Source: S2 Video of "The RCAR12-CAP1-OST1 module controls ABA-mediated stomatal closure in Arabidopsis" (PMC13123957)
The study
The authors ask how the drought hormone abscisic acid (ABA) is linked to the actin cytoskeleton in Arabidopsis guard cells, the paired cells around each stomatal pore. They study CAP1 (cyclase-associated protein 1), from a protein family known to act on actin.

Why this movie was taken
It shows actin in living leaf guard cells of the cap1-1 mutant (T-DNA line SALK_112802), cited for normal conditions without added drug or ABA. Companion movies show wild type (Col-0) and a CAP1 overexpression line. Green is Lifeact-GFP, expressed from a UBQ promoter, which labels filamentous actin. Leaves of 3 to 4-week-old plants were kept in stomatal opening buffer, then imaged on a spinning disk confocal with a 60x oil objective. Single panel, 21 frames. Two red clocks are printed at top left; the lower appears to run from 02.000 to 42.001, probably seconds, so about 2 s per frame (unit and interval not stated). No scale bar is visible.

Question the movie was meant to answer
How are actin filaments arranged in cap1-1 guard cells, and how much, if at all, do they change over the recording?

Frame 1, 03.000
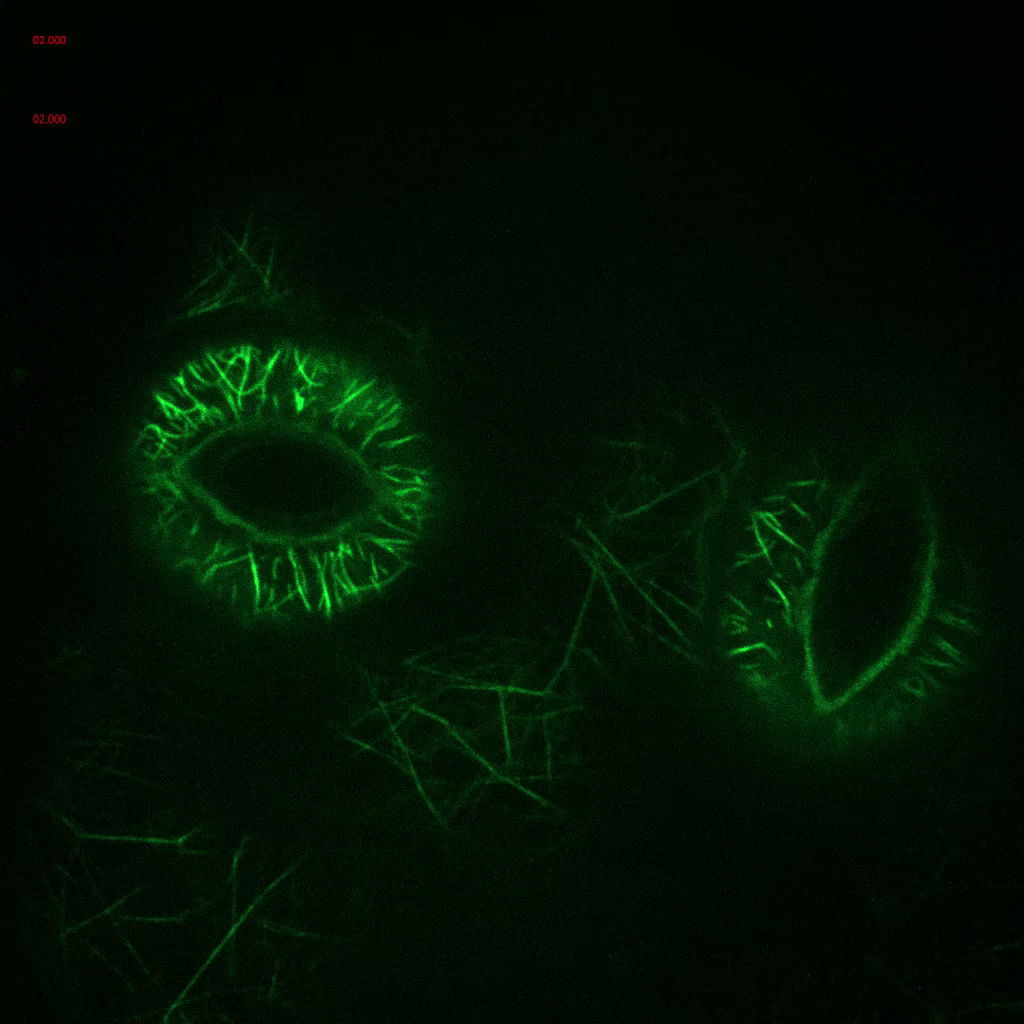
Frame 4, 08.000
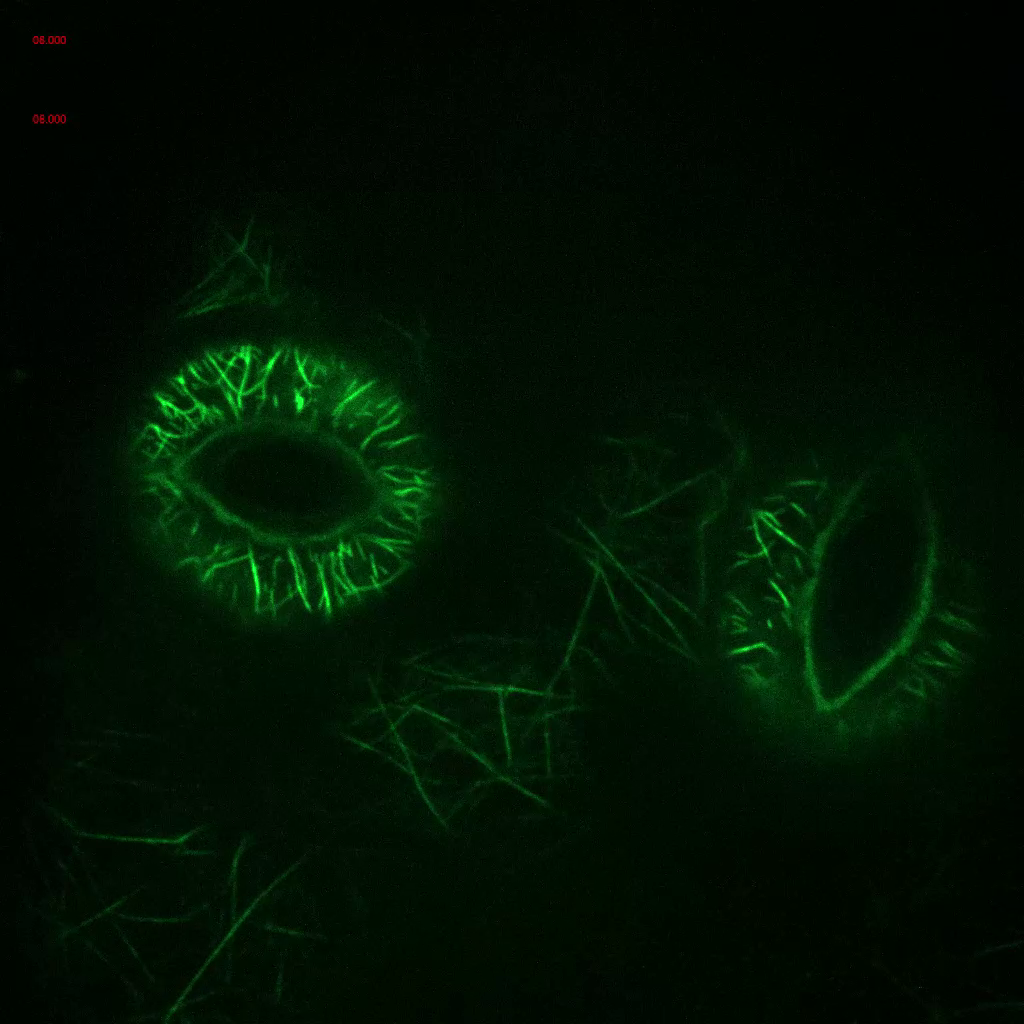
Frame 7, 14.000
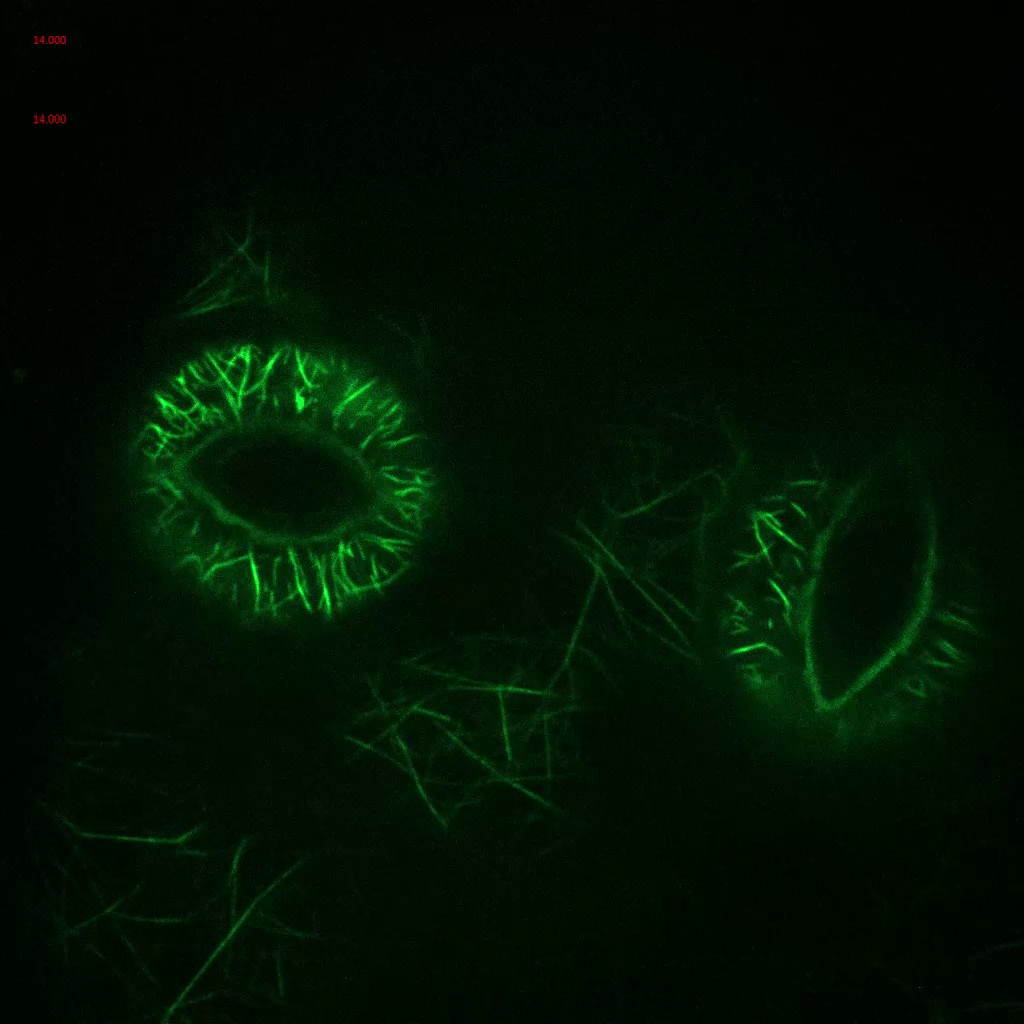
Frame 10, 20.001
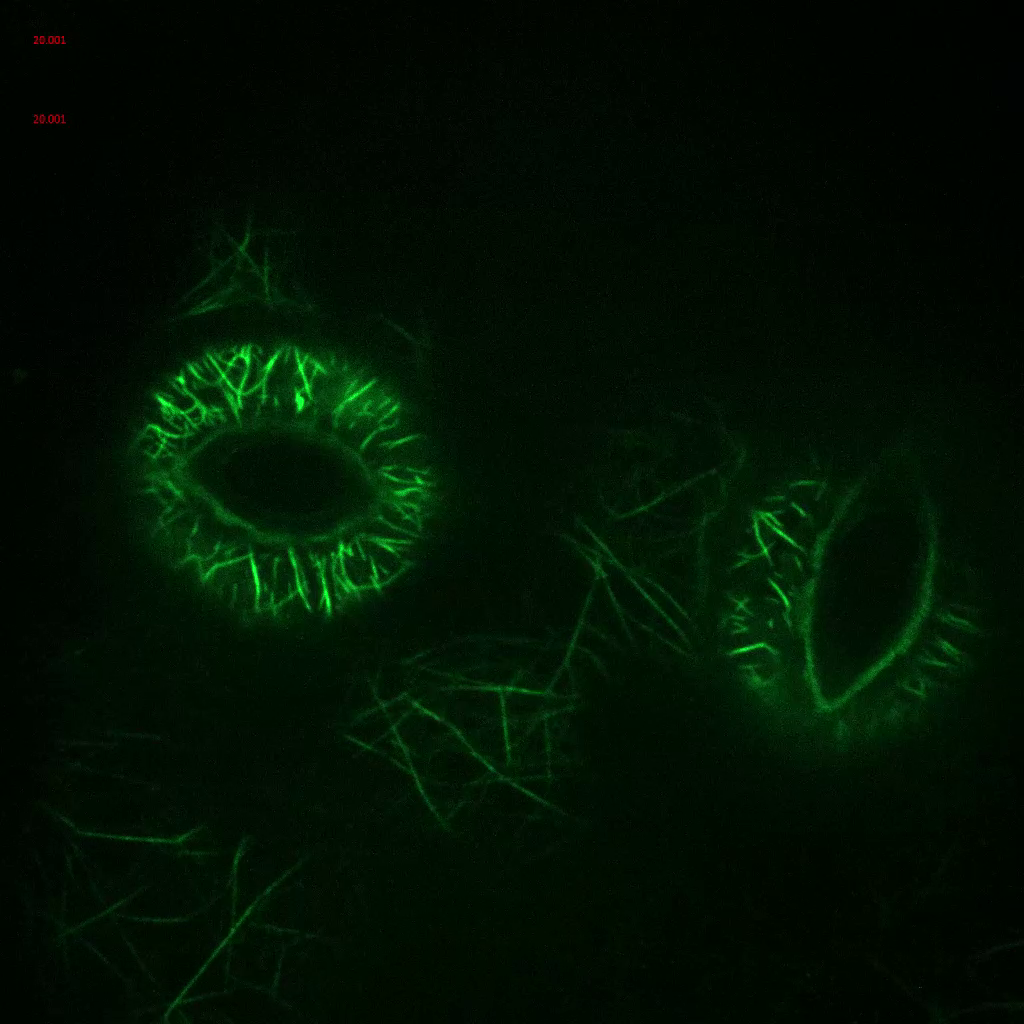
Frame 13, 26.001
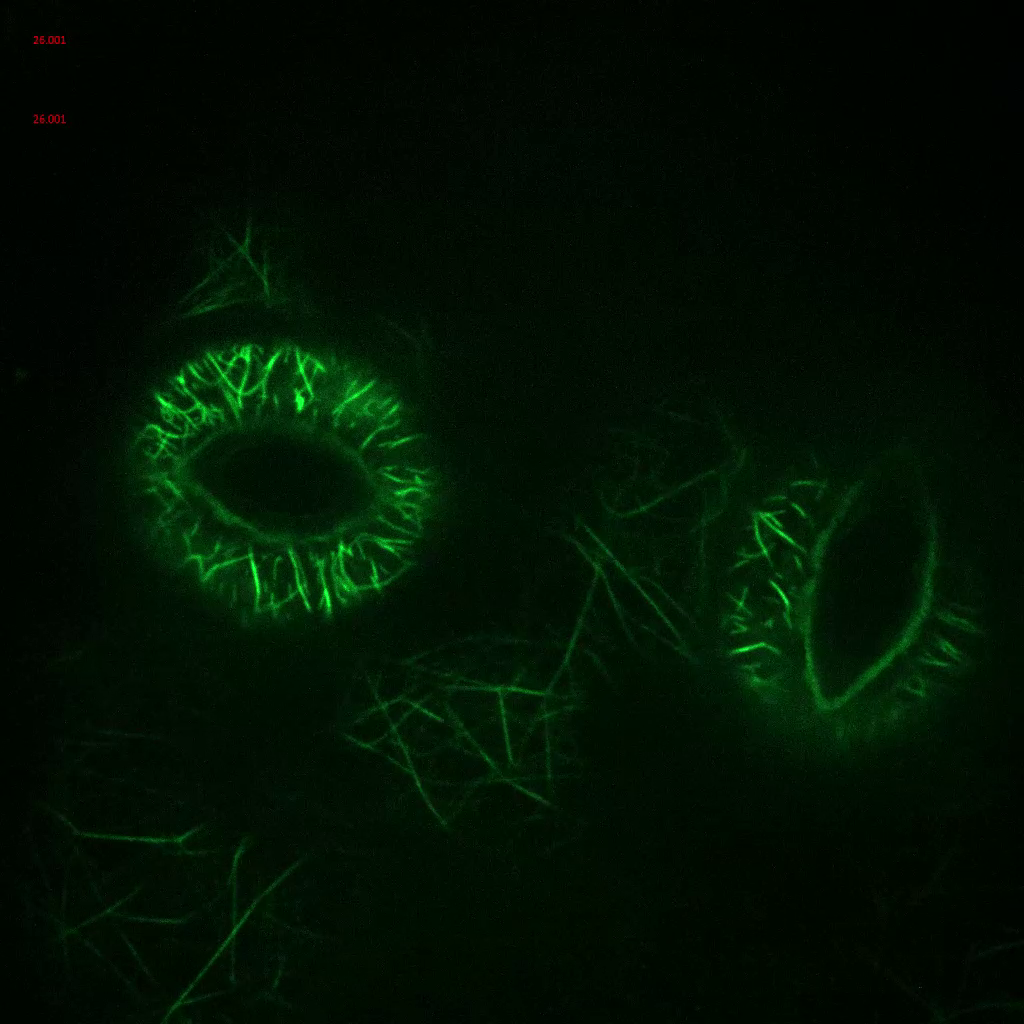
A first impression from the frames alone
Guard-cell actin framework stays almost fixed for about 40 s without CAP1. Seen: most thick bundles and forks can be matched one to one from the first frame to the last, while a minority of fine strands move. The measurement in my notes gives a pattern correlation near 0.95 at 10 s and 0.9 at 38 s. The companion movies give about 0.65-0.75 at 10 s in wild type and 0.35-0.45 with CAP1 overexpression. Established: CAP proteins recharge actin monomers and work with ADF/cofilin, so their loss could slow turnover. Inference: actin rearrangement rate may scale with CAP1 dose. This is one recording per genotype, and radial bundles in open wild-type stomata are already long-lived, so pattern persistence is not a turnover rate.

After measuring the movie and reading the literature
Actin barely moves in guard cells lacking CAP1
In both leaf pores filmed from a plant mutant lacking the protein CAP1, the actin skeleton kept almost the same pattern for 40 seconds, while in the two normal and three CAP1-overproducing pores filmed much of it was rearranged within 10 to 20 seconds.

Stomatal guard cells rearrange actin when the pore closes. CAP1 is expected to help ADF take filaments apart and recycle monomers, so a mutant without it should rebuild its actin slowly. The observation put forward is that the radial actin framework in cap1-1 guard cells hardly changes over about 40 s.

It is there, in 2 of 2 mutant stomata. Forks and bundles can be matched from first to last frame. Pattern correlation is 0.95-0.96 at 10 s and 0.88-0.91 at 40 s. Two wild-type stomata give 0.72 and 0.57 at 10 s, and three CAP1-overexpressing stomata 0.46, 0.28 and 0.36 before that movie's focus jump. A few fine mutant strands do move. Drift, bleaching, repeated frames and compression do not account for the difference. Wild type drifts in focus, but frame pairs of matched contrast remain just as different, and blurring a frozen mutant cell lowers its correlation only to 0.95.

Cause and mechanism are untested. There is one field per genotype, no complemented line imaged, and a fixed pattern can hide subunit exchange. Reduced remodelling from CAP1 loss is the likeliest reading, at about 60%. It fits the paper's latrunculin test. It also survives a test I added: among small tiles of equal skewness and contrast, the mutant is still more persistent (0.94 against 0.68 and 0.38 at 10 s). One sparse bin went the other way at 20 s. This weakens the idea that stable radial bundles, known from open wild-type stomata (PMC6600335), explain everything.

The stronger rival is a slowed specimen. Pavement-cell actin in the mutant field is also more persistent, in 4 of 4 patches, which either the genotype or the leaf's condition could produce. And the dose order breaks there: wild-type and overexpressor pavement patches overlap. I therefore limit the graded claim to guard cells, and hold it as a lead.

The paper already makes the main point. It cites this video for 'more stable, thick bundles' and concludes that CAP1 loss weakens turnover. In the figures opened (3, 7, S4, S5, S6, S13) it plots stills, not change over time. Slower turnover with more bundling is also what loss of ADF7 gives in root cells (PMC9499291).

So this adds numbers to a published statement. Several plants per genotype, a complemented Lifeact line, and single-filament lifetimes or FRAP would decide cause and dose.

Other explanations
1. Whole specimen slowed by leaf condition or mounting, about 25%. For: all 4 pavement patches in the cap1-1 field are also more persistent (0.83-0.87 at 10 s) than 4 WT patches (0.58-0.74) and 3 OE patches (0.25-0.69). Against: fine strands still change, signal and focus are steady, and the paper reports the same direction over three experiments with LatA. A whole-plant mutant predicts pavement slowing too, so this cannot be separated without replicates.
2. Array geometry, stable radial bundles of an open stoma, about 8% as main cause. For: PMC6600335 reports radial filaments retained in wild-type open stomata; cap1-1 tiles are higher in skewness (median 1.20 against 0.75 and 0.82). Against: the genotype gap persists in 6 of 7 skewness-contrast bins holding both cap1-1 and WT tiles; the exception is the bin of 4 and 11 tiles, at 20 s only. Brightest bundles are also lost in WT and OE. Bundle thickness and pore aperture were not matched directly.
3. Focus drift exaggerating loss in WT and OE, about 5% as main cause. Real in WT (one stoma's contrast 18.5 to 12.8 and back to 16.1) and at OE frames 11-12, but contrast-matched WT pairs stay low and simulated blur has little effect. A slow plane shift is not fully excluded.
4. Compression, repeated frames or noise, under 2%.

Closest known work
Nearest, opened: PMC13123957 (source): same mutant, cell type and this very movie, said to show more stable, thick bundles. Left as new: only the numbers over time and the guard-cell ordering across three genotypes.
PMC9499291 (opened): adf7 root cells show less severing, slower depolymerisation, more bundling, longer lifetimes; same kind of defect from loss of an ADF, different cell and protein.
PMC6600335 (opened): wild-type guard cells; radial filaments in open stomata bundle and are stabilised; no CAP1.
PMC7744591 (opened): review; CAP1 promotes turnover with ADF and profilin in vitro, and CAP1 depletion impairs apical actin polymerisation in pollen tubes (Jiang 2019).
PMC6575588 (Jiang 2019): not open. The source cites it for reduced dynamics in cap1-1 pollen tubes; I could not check this.
PMC5014199 (passages only): yeast disassembly factors including Srv2/CAP; persistent cables there were tied to aip1 loss, not srv2.
PMC10949937 (abstract only): bundling by fascin protects filaments from cofilin.
PMC404026 (mammalian CAP1 and cofilin-induced dynamics): not open, title seen in a check.

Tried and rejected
My own earlier reading that the dose order covers pavement cells: dropped. WT and OE pavement patches overlap, and the earlier OE values included the focus jump.
Codec freezing and repeated frames, drift and bleaching, noise-only decay under an assumed noise model: rejected.
OE focus jump: real, removed by using frames 1-11. WT defocus: real, tested with contrast-matched pairs and simulated blur, does not explain the gap.
Geometry-only explanation: weakened by tile matching, not excluded.
OE pavement patch PV4: registration failed (shift 18 px), excluded. OE PV1 also had a shift of 6.5 px in a check, so its 0.25 is unreliable.
Jiang 2019 and Bertling 2004 could not be read.

